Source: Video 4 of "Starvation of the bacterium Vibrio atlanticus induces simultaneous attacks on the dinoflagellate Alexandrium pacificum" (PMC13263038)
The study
The authors mix cultured Vibrio with single-celled, flagellated algae in enriched natural seawater, and use microscopy, cell counts, proteomics, gene expression and bacterial mutants to study how the two interact and what conditions affect this.

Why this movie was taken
It is a close view of bacteria and algae together. The large round cells are A. pacificum strain ACT03; the small cells are V. atlanticus LGP32. The text cites the movie for bacteria grown beforehand for 60 h in Zobell medium (a nutrient-stressed culture), though the caption does not give the culture age. It was recorded on a confocal microscope; the frames shown are a single greyscale panel with no visible fluorescence colour. The red arrows are overlays, not part of the sample. No clock, frame interval or scale bar is visible; the paper gives Alexandrium cells as 25-40 µm and Vibrio as about 0.5-0.8 µm thick.

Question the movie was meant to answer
How are the small cells distributed around the different large cells over time, and does the appearance of any large cell change?

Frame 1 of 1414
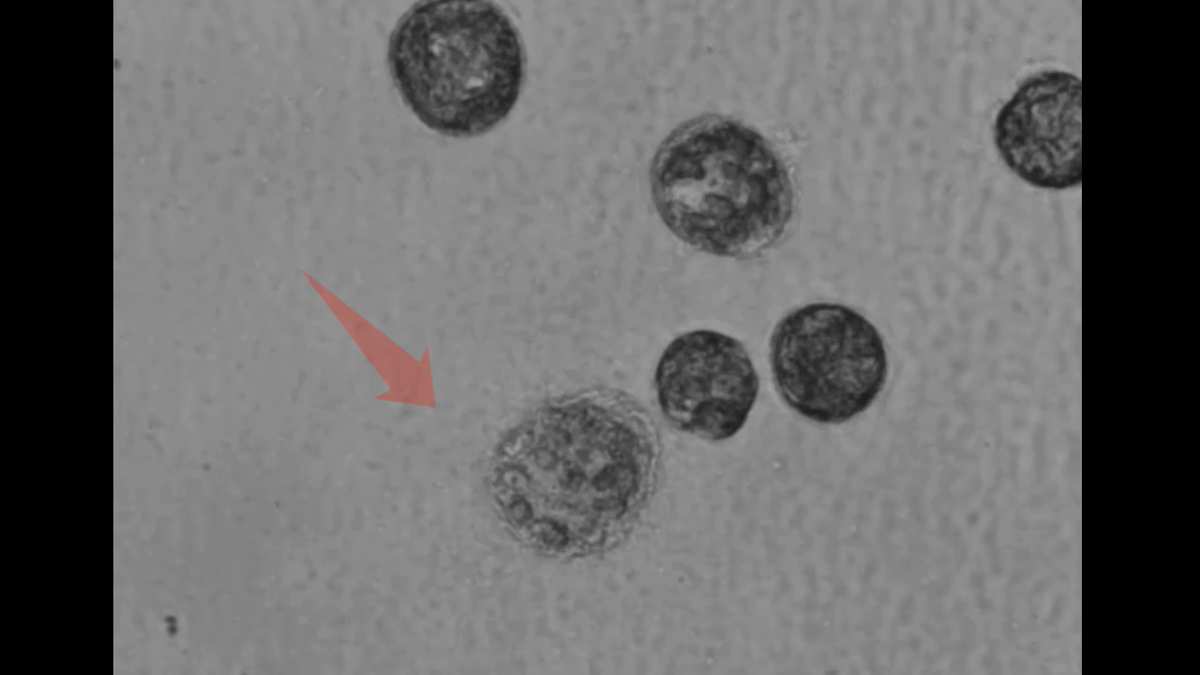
Alexandrium pacificum is an armoured, photosynthetic dinoflagellate: a cellulose-plated theca encloses its cytoplasm, dense chloroplasts and a large nucleus, and two flagella normally drive it in a spiral swim. Here it shares seawater with Vibrio atlanticus, a far smaller, motile bacterium that can generally follow dissolved nutrients, including those leaking from algae. The experiment asks whether the bacteria spread evenly or gather on particular algae, and whether those algae then change.

The six algae already differ in condition. Four are compact and dark with sharp edges, as expected of cells whose pigmented contents and envelope are intact. The cell above the close pair has clear gaps in its contents and a pale space beneath its outer boundary, perhaps because the protoplast is pulling away from the theca. The arrowed cell is the most altered: its contents are paler and clumped into granules, and a ragged, textured fringe replaces a crisp outline. That fringe could be a crowd of Vibrio, a shed envelope, or leaked material; movement in later frames should help separate these. Because this cell is abnormal at the outset, the frame cannot tell whether bacteria caused the damage or were drawn to a cell already failing.

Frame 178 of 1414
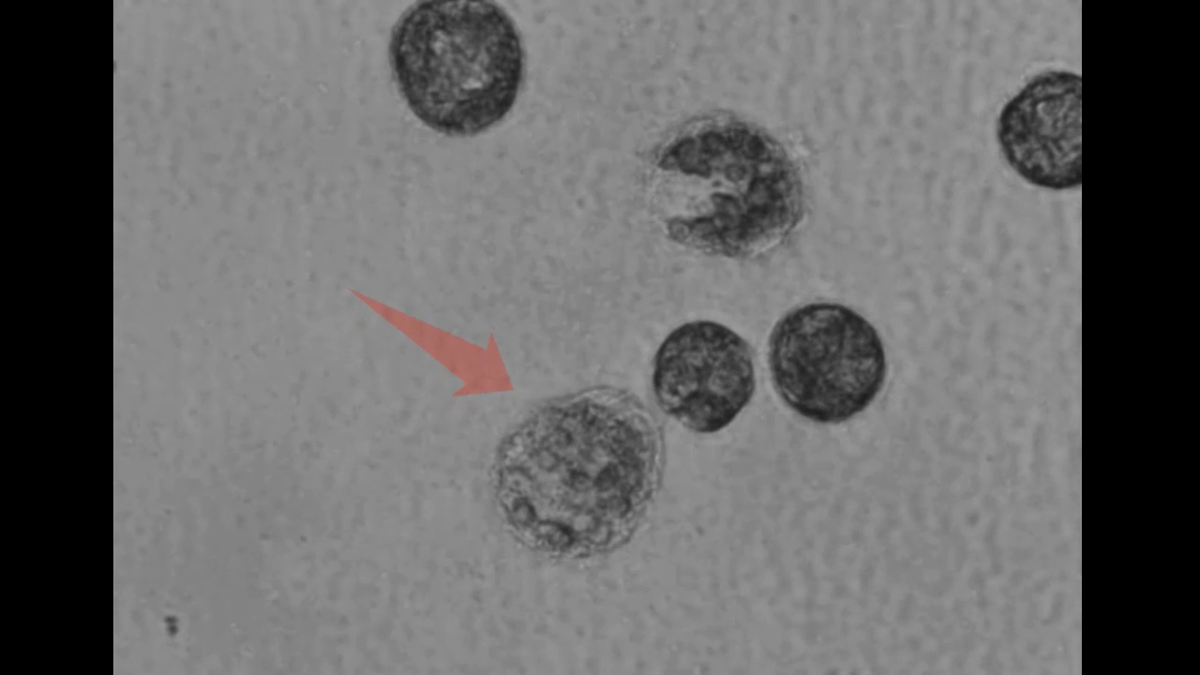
The alga above the close pair is losing its integrity, while the four compact cells keep their dense contents and sharp edges. At the start a thin dark rim still closed off its pale gap. That rim faded mostly before about frame 60 and was gone by about frame 90, so the pigmented contents now form a C open on one side, with a faint, rough boundary across the mouth. The one-sided loss suggests a local failure of the cell's membrane and cortical cytoplasm, with the remaining contents retracting or leaking, rather than the even shrinkage I suggested earlier. Only after the rim has gone, from about frame 100, do moving specks outside the opening clearly increase, roughly doubling their flicker; they are probably Vibrio starting to gather.

Over the same period the arrowed cell loses part of its fringe of moving specks, while the folded layers facing the pair persist. The fringe therefore combines a mobile part, probably bacteria now dispersing, with a fixed part, probably detached envelope. Individual bacteria cannot be followed here, so whether they caused the failure remains open.

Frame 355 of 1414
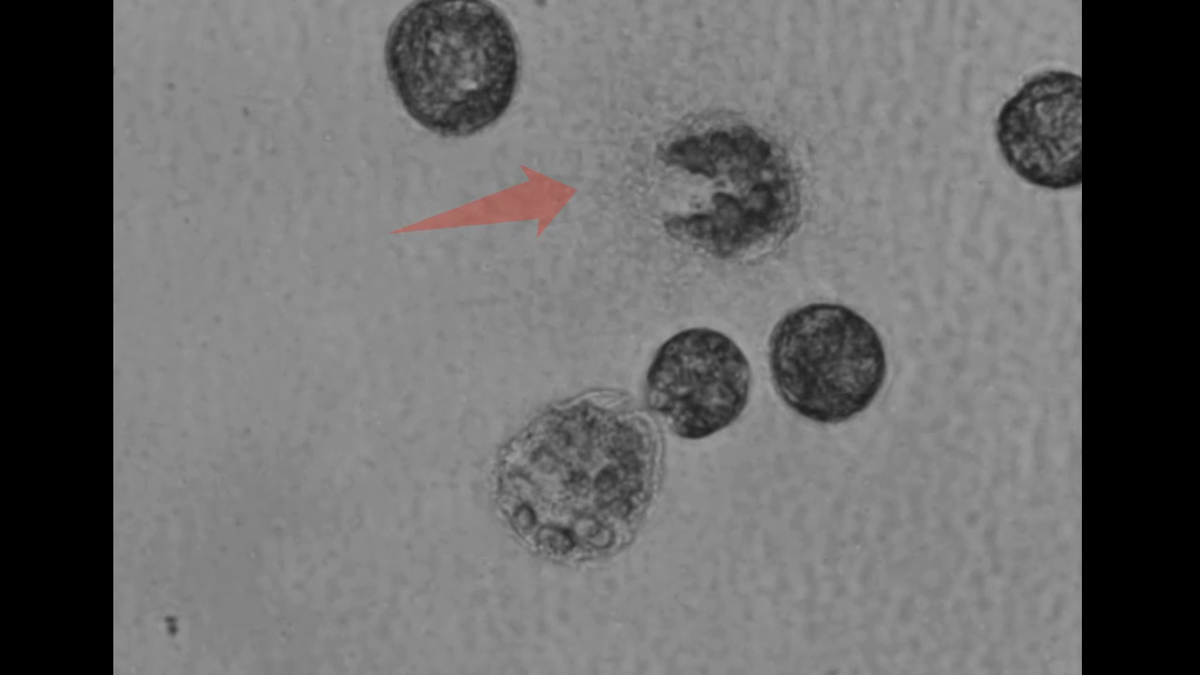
Vibrio now appear to be gathering around the ruptured, C-shaped alga. The haze of moving specks that had begun outside its open side thickens into a loose halo reaching about a cell radius or more beyond the surface. The compact algae gain no comparable halo, so the response is selective. Because the rim failed before this halo formed, the simplest reading is that dissolved contents leak out and motile bacteria follow the gradient. Escaping granules are a weaker explanation: the specks rearrange almost completely between successive images, and in the authors' supernatant-only movie an alga sheds its contents without any such halo. The order argues against this crowd having caused the opening, though earlier attack by fewer bacteria or by secreted factors remains possible; in a related Alexandrium, a fatty acid from another Vibrio damages the cell envelope (PMC3953379).

The alga first arrowed loses more of its moving fringe, and its folded envelope and rounded inclusions stand out more clearly. Its bacteria may have left to join the new crowd, but no individual can be tracked between them. The smaller cell of the pair rolls by roughly 15 degrees and shifts against this remnant, bringing a pale patch it already had at the start toward the contact.

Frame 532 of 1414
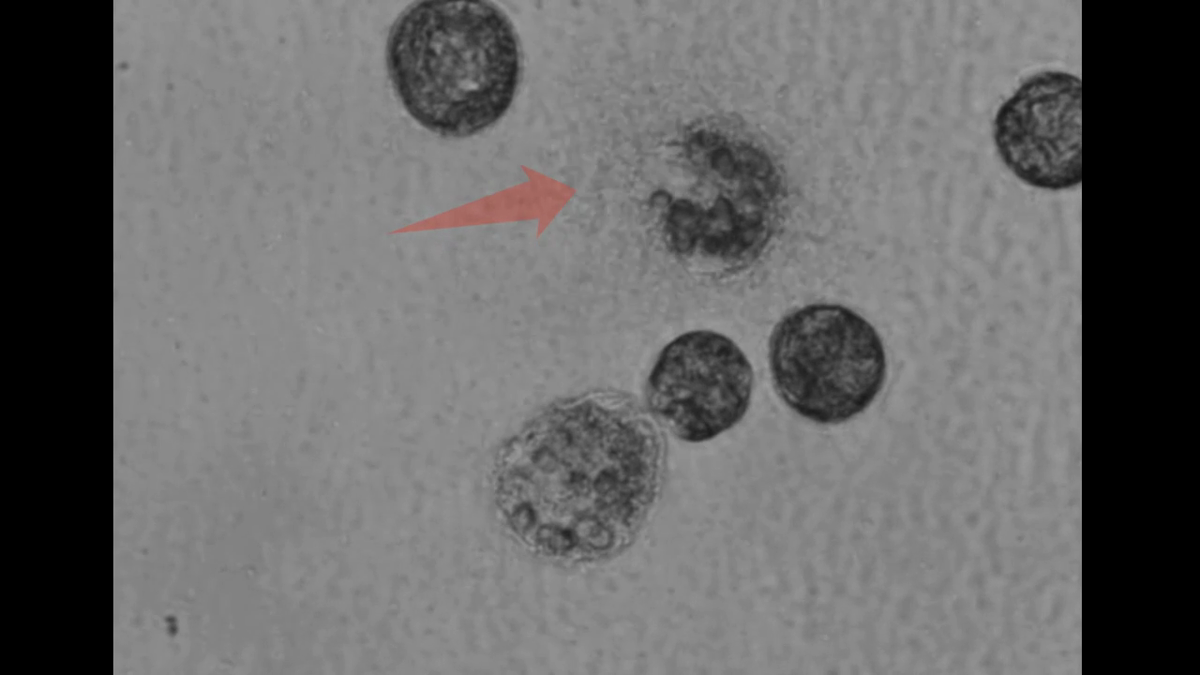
The Vibrio-like halo keeps thickening and spreading outward while the ruptured alga breaks down internally. Its pigmented contents loosen from a nearly continuous C into rounded lumps, probably plastids and other membrane-bound bodies swelling or rounding up as the cytoplasm holding them together disperses. The lower arm develops a globule at its tip early on. In the second half, the contents also turn by about 30 degrees, swinging the mouth of the C away from the pair, and this turn probably explains much of the shortening and paling of the upper arm. Pale layered envelope stands off the contents on the side facing the pair, while the far margin blurs into specks.

The crowd now coincides with breakdown, so bacterial enzymes could be speeding it, but a ruptured cell would also digest itself. The older remnant changes little and keeps only a weak fringe of moving specks, as expected if it has less left to leak. The smaller cell of the pair stays dense and its pale patch is less distinct, with no sign that the patch is leaking.

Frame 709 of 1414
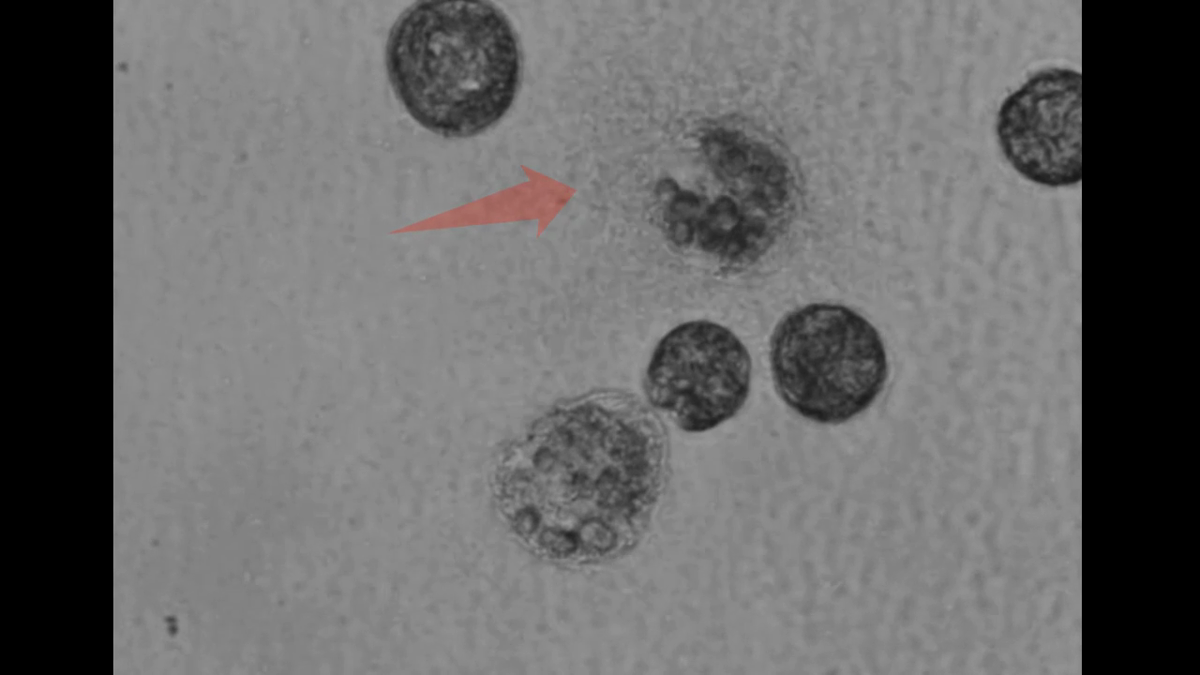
The ruptured alga keeps breaking down, but slowly: its C shape survives while its contents separate further into discrete bodies. In the lower arm, dark lumps resolve into globules with dark rims and paler centres, much like the inclusions in the older remnant. The outer side of the C turns paler and more granular. This probably reflects organelles rounding up as the cytoplasm between them is lost, and it suggests that both cells follow a similar path at different stages, although slight rotation or focus may sharpen some globules.

The Vibrio-like halo thickens a little more, and its specks now also fringe the closed side, so the crowd is not confined to the opening. Continued leakage through a generally permeable envelope would explain this. The older remnant also regains a fringe of moving specks, much weaker than the halo but centred on its own edge. It is therefore not exhausted as an attractant; alternatively, its loose envelope may simply trap bacteria from a growing local population.

The smaller cell of the pair edges away from the remnant and shows a notch where they touched. It stays dense and gains no crowd, so the notch could be a normal thecal groove rather than damage.

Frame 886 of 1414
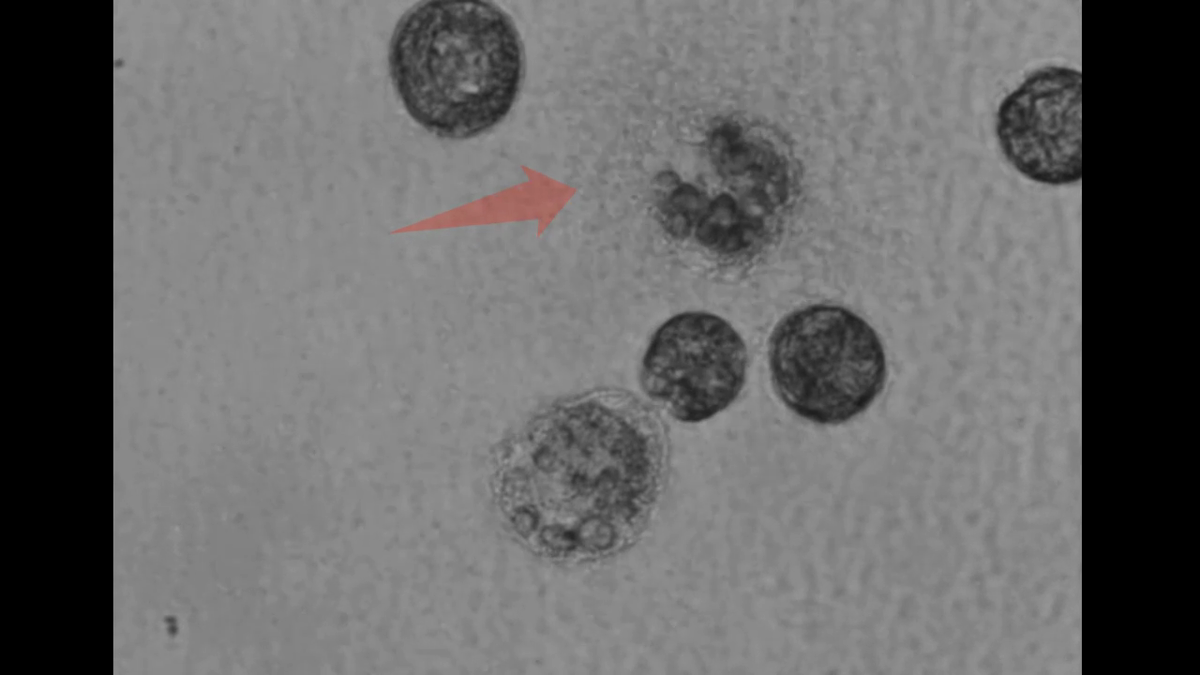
The ruptured alga keeps breaking down gradually. Its closed side, still a nearly continuous mass at the start, now resolves into rounded bodies with pale centres, and the upper arm has narrowed to a dark lump at its tip. The lower-arm globules hardly change, so rounding-up has probably spread through the remaining cytoplasm rather than intensifying where it began. A pale, layered fringe now stands off the closed side, perhaps loosened envelope with Vibrio among it, although a small focus change may sharpen it.

The Vibrio-like halo thickens and extends farther into the surrounding water, its fine texture rearranging between successive images. That fits mobile bacteria recruited to a continuing nutrient source better than fixed debris. The older remnant keeps its weaker fringe of moving specks. The larger cell of the pair has specks mainly on the side facing the ruptured alga and few on its far side, so it sits in its neighbour's crowd rather than attracting one of its own.

The smaller cell of the pair drifts a little farther from the remnant, carrying its notch and pale patch with it. Those features therefore belong to that cell, but its dense contents still give no clear sign of lysis.

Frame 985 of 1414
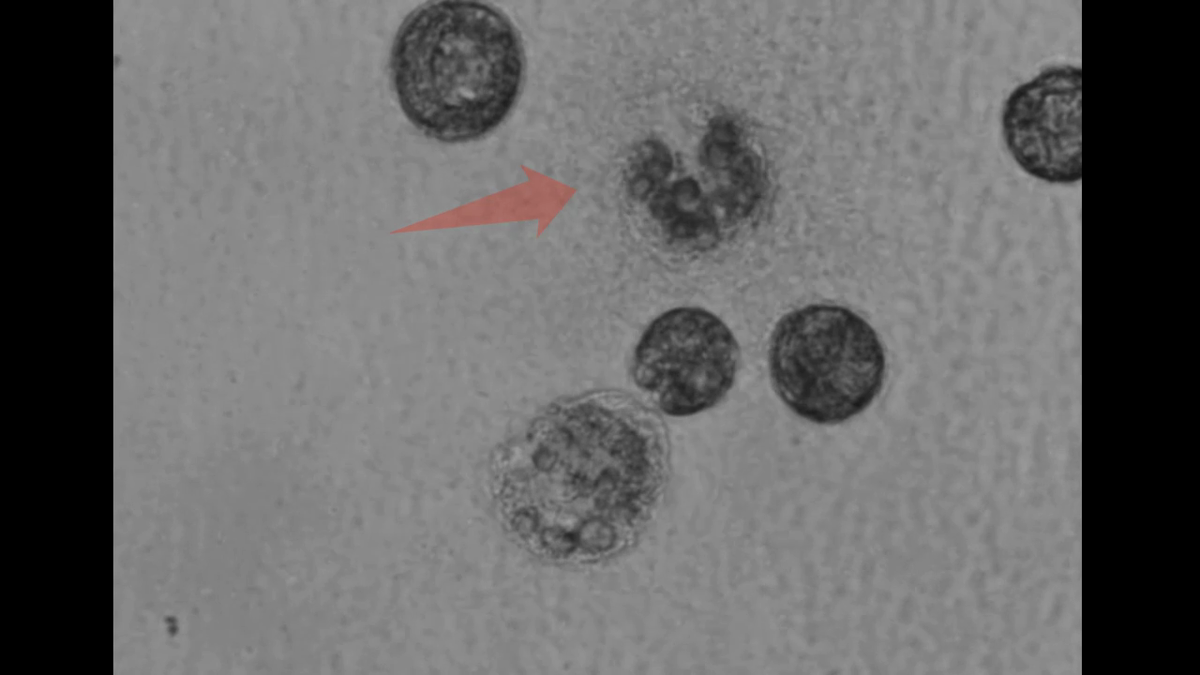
The ruptured alga is now being turned and carried as a largely intact clump, with little clear further breakdown. Early on it barely moves. Then its lower arm swings up and the mouth of the C turns by about 30 degrees farther from the pair, while the whole remnant shifts away from its closed side. The spacing between the arms hardly changes, so rotation explains this better than contraction, and some matrix or envelope must still bind the globules together. The upper arm looks thick and lobed again, so the narrowing I reported earlier was probably partly viewing angle.

The Vibrio-like halo remains dense around the moving remnant, and the older remnant keeps its weaker fringe. Swimming bacteria push and rotate passive particles in other systems (PMC4992151), so uneven jostling by the crowd may drive this, though local flow is equally possible. Uniform drift is unlikely: the older remnant and the larger cell of the pair stay put. The smaller cell drifts the same way as the clump but stays against the older remnant's edge and rocks back and forth, still dense and without a crowd of its own.

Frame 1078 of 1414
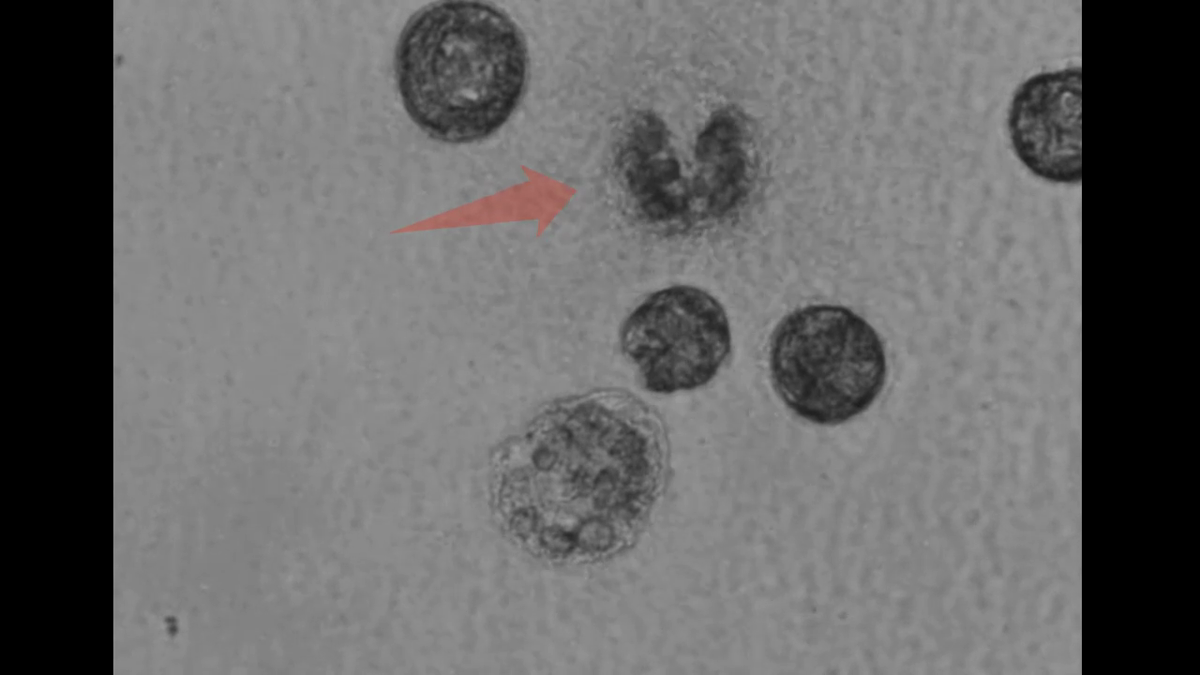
The ruptured alga keeps turning as one bound clump, in the same sense as before but more slowly, so its mouth now faces directly away from the pair. The arms look more even and the cleft between them deeper, while the globules lose their crisp rims. Because the whole clump is moving, tilt or focus explains this more simply than a burst of digestion. The Vibrio-like halo travels with it, and a fine, shifting fringe surrounds its outer side, as expected if leakage still holds bacteria there.

The smaller cell of the pair clears the older remnant, moving the same way as the ruptured alga and turning slightly in the same sense. This shared motion makes local flow more likely than I allowed earlier, although swimming bacteria could be stirring that water. The older remnant and the larger cell of the pair stay put, perhaps stuck to the glass. The smaller cell remains dense and attracts no crowd, despite its notch and its place near the halo, so proximity alone has not made it a target.

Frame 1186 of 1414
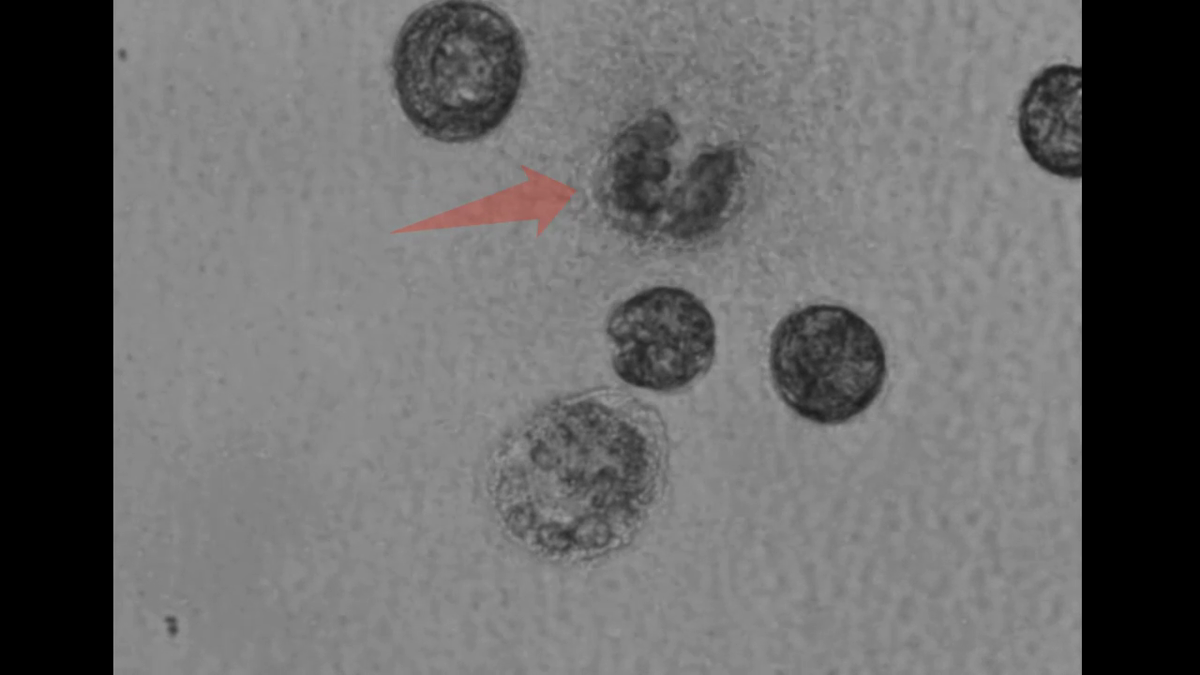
The ruptured alga and the smaller dense cell go on turning in the same sense as before, now farther and faster. The C-shaped clump rotates by about another 30 degrees, in steps that become larger late in the interval, one arm rising as the other drops, so that its mouth begins to swing toward the side opposite the arrow. It keeps drifting sideways toward the arrow, with a small added shift toward its closed side. The smaller cell drifts the same way and turns by roughly 20 to 25 degrees in the same sense, while the alga at the field's margin drifts the opposite way, out of view. Shared rotation with opposed drifts fits uneven, slowly turning local water movement better than a uniform current; swimming Vibrio could be stirring it, but convection could too.

The pale layered fringe on the clump's outer side looks clearer again, supporting tilt or focus as the cause of its earlier blurring, with little new breakdown. The Vibrio-like halo persists around it and in the water beyond its mouth. The dense algae still attract no comparable crowd, and the smaller cell's notch turns with it without visible leakage.

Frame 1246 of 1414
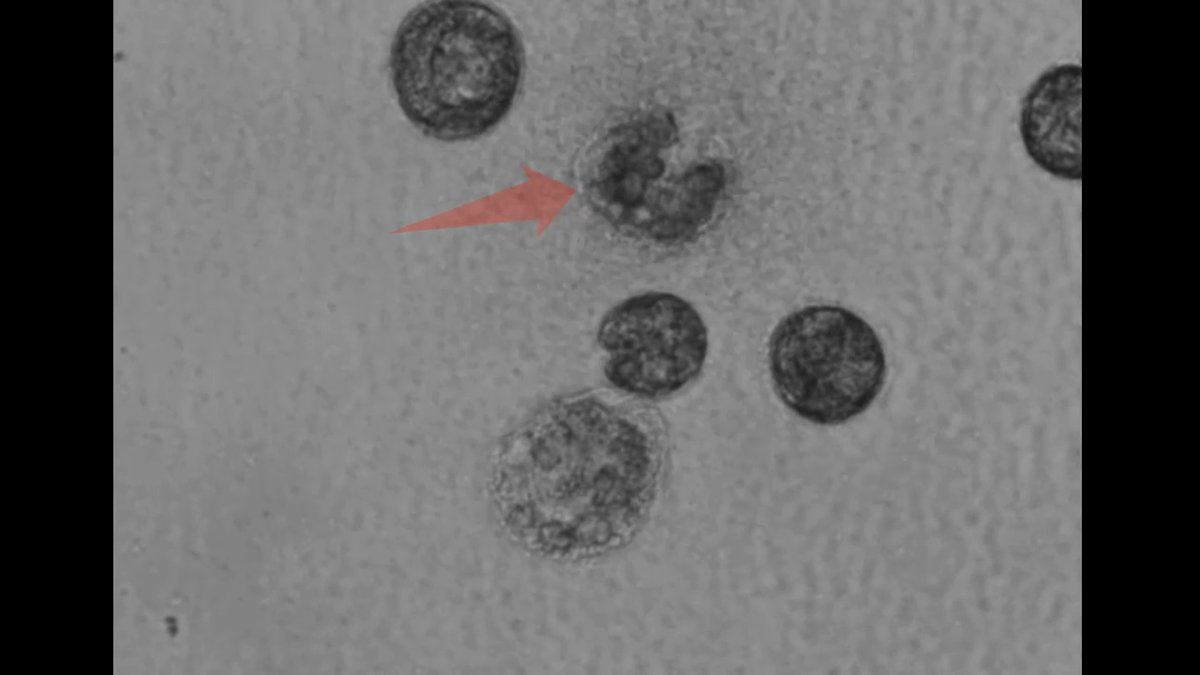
The ruptured alga keeps turning in the same sense as late in the last interval. Most of the turn comes in the first third, when the arm farther from the arrow drops; the clump then mainly drifts toward its layered outer side. The cleft becomes shallower and that arm looks shorter and blunter, but the tips stay about as far apart, so tilt of a bound clump explains this better than retraction. Pale-centred bodies show more clearly along its closed side, probably brought into view by the tilt rather than newly formed.

Faint curved layers still stand off this side, suggesting that envelope remains attached to the contents. The Vibrio-like halo persists around them and beyond the mouth, as expected if nutrients are still leaking out.

The smaller dense cell drifts the same way, back to the edge of the older remnant, which stays put, so shared local water movement remains likely. Its notch has not visibly opened or leaked, and neither it nor the other compact algae gain a comparable crowd.

